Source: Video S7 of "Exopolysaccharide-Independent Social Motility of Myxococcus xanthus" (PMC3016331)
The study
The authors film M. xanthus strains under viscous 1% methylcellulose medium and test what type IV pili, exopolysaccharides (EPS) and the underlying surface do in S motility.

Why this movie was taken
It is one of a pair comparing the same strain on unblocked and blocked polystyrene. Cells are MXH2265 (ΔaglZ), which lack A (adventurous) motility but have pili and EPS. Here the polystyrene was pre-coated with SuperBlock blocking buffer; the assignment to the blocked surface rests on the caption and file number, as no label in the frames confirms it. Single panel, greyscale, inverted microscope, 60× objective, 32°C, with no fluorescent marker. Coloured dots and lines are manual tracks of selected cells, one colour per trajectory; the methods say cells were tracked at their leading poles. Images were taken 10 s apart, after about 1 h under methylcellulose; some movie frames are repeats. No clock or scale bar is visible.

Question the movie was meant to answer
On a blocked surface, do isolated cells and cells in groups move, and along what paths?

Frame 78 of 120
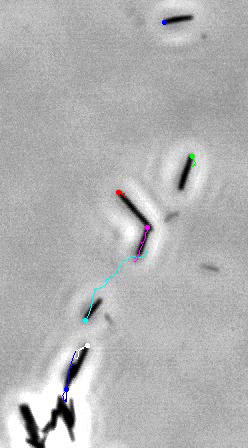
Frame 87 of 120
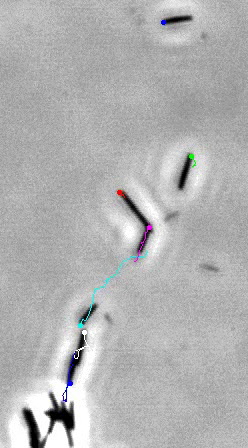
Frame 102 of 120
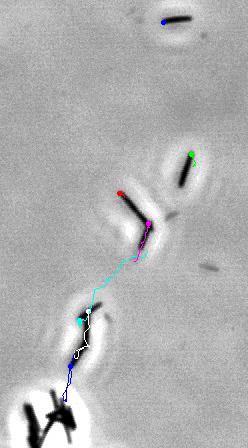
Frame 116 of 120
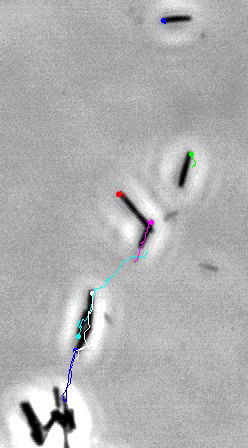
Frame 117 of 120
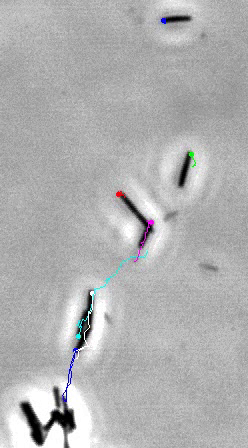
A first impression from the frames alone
The detached trio shows net movement away from the cluster, which pulling within the group cannot explain alone. Seen: between about frames 93 and 102 the partner and faster rod advance away from the cluster by similar amounts, and the short rod's tracked pole shifts less but the same way. Between frames 113 and 116 the partner and faster rod advance again while the short rod slides back by a smaller or similar amount. Known: in viscous medium, forces that cells exert only on one another cannot move the group's drag-weighted centre. Inference: unless drag is very unequal, some cell must grip something outside the group, such as deposited EPS or the blocked plastic ahead, or be pushed from behind. By frame 102 a clear gap separates the trio from the cluster, so direct pushing is unlikely. This cuts against the notes' mutual pulling as a complete account and suggests usable traction on blocked plastic.

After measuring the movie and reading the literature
Three detached bacteria shift together away from cluster
In one event, three touching bacteria that had left a cluster shifted as a group by about 2.5 micrometres in 50 seconds on coated plastic; gripping something outside the trio is the likelier reason, but two cells pulling on a third that is stuck to the plastic would look almost the same.

The deciding tests are missing: no drag measurement, no visible EPS or pili, and no second detached group on blocked plastic. What follows is one event of six 10 s steps.

The first reader saw three rods, just off a cluster, shifting together away from it, and argued that pulling on one another cannot explain this. The shift is real. The combined dark-pixel centroid moves about 21 px, some 2.5 µm, while lone cells move at most 1.5 px per step and 0.6-2.4 px in total. The partner's pole goes 39 px and the faster rod's 33 px outwards; the short rod's tracked pole goes 11 px back. A gap separates them from the cluster throughout.

The inference is weaker than it looked. The short rod's pole does move outwards in two successive steps, as reported. But its other end moves inwards in the first of these, so the rod is turning about a still centre. All three rods truly advance in only one step of six, frames 100-105, and the short rod returns in the next. That one step exceeds the noise and no positive drags balance it. Otherwise, a short rod held fast while the other two haul themselves past it fits nearly as well: the last step needs a drag ratio of just 1.3, the whole window about 3.4. I put an anchor outside the trio at about 60% and unequal drag at about 30%. A stuck short rod would itself be gripping the surface, so the two differ mainly in which cell holds on.

EPS on the plastic is the most plausible anchor. Figure 5B shows wild-type cells leave a little on blocked plastic. The partner's pole lies close to the short rod's earlier track in four of seven images, but not in the other three, nor at 300 s, and the short rod's body occupies that line. Residual binding to the plastic is the alternative; pili on cells ahead are less likely.

The paper already covers the biology. Figure 4B is this field with these tracks, the text says groups stay motile on blocked plastic and that shed EPS supports movement there, and Figure 7D draws a group anchored to surface EPS. On unblocked plastic a two-cell group moves further, about 62 px out and 77 px back. What is left is a force-balance argument from one event, unresolved.

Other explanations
1. Pulling within the trio on a short rod that is held to the surface or has much more drag (30%, raised after). For: a nearly fixed short rod with the pair hauling itself past fits 95-109; the last step needs a drag ratio of only 1.3, and the whole window about 3.4 by poles. Against: 100-105 needs the short rod to be carried with the pair; that advance (about 4 px) is well above lone-cell noise (maximum 1.5 px) but is a single step and reverses. A stuck short rod would itself be a grip on the surface, so this differs from the best explanation only in which cell grips.
2. Direct pilus grip on incompletely blocked plastic (15%, a form of external anchor). For: a few EPS- cells move on blocked plastic (Fig 1; 5 of 32 long tracks in Video S2 exceeded 16 px in 2 min, a check, not corrected for rotation). Against: the text reports much reduced pilin binding to it.
3. Pili reaching the magenta/red cells ahead (5-8%). Against: roughly 67 px (8 µm) or more away by a check, whose white pole is 5-7 px off in two images; heading not towards them; no reciprocal approach.
4. Push from the cluster (<5%). Against: visible gap throughout; retracting pili would pull backwards (inference).
5. Drift, splice or tracking artefact (<5% for the net shift). Against: checks.

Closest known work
Nearest: PMC3016331 (source, opened): same field, same tracks, same proposed anchor. What is left as new is only a force-balance reading of one event, unresolved by the data.
PMC4731782 (opened at keyword passages): single M. xanthus cells move by pili in methylcellulose, EPS discussed as adhesive and lubricant, Pseudomonas Psl trails as a parallel. Same assay; single cells, not detached groups.
PMC9109919 (opened at keyword passages): pili bind EPS on neighbours or deposited on the substrate. Same mechanism; genetics.
PMC8132470 (opened at keyword passages): N. gonorrhoeae model with pilus-pilus and pilus-substrate forces, including microcolony motility on a substrate. Same physical idea; different organism.
PMC4565587, PMC4928896, PMC4880591: search results only, not opened.

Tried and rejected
My first draft said two successive steps (95-105) had all three rods moving the same way. Measuring the short rod's far end showed that 95-100 is rotation about a still centre, so the claim is cut to 1 of 6 steps and external grip lowered from 80% to 60%. Automatic white-dot tracking failed after frame 100; the axis, track-distance and drag values built on it in checks were replaced by eye readings from a check. Those readings are mine, not blinded. Track statistics for S2 and S5 (5 of 32 and 17 of 43 tracks above 16 px) are not a controlled comparison, because scale, focus, rotation and tethered cells differ. The large S5 mover is one long rod or an end-to-end doublet, so not used as a group.

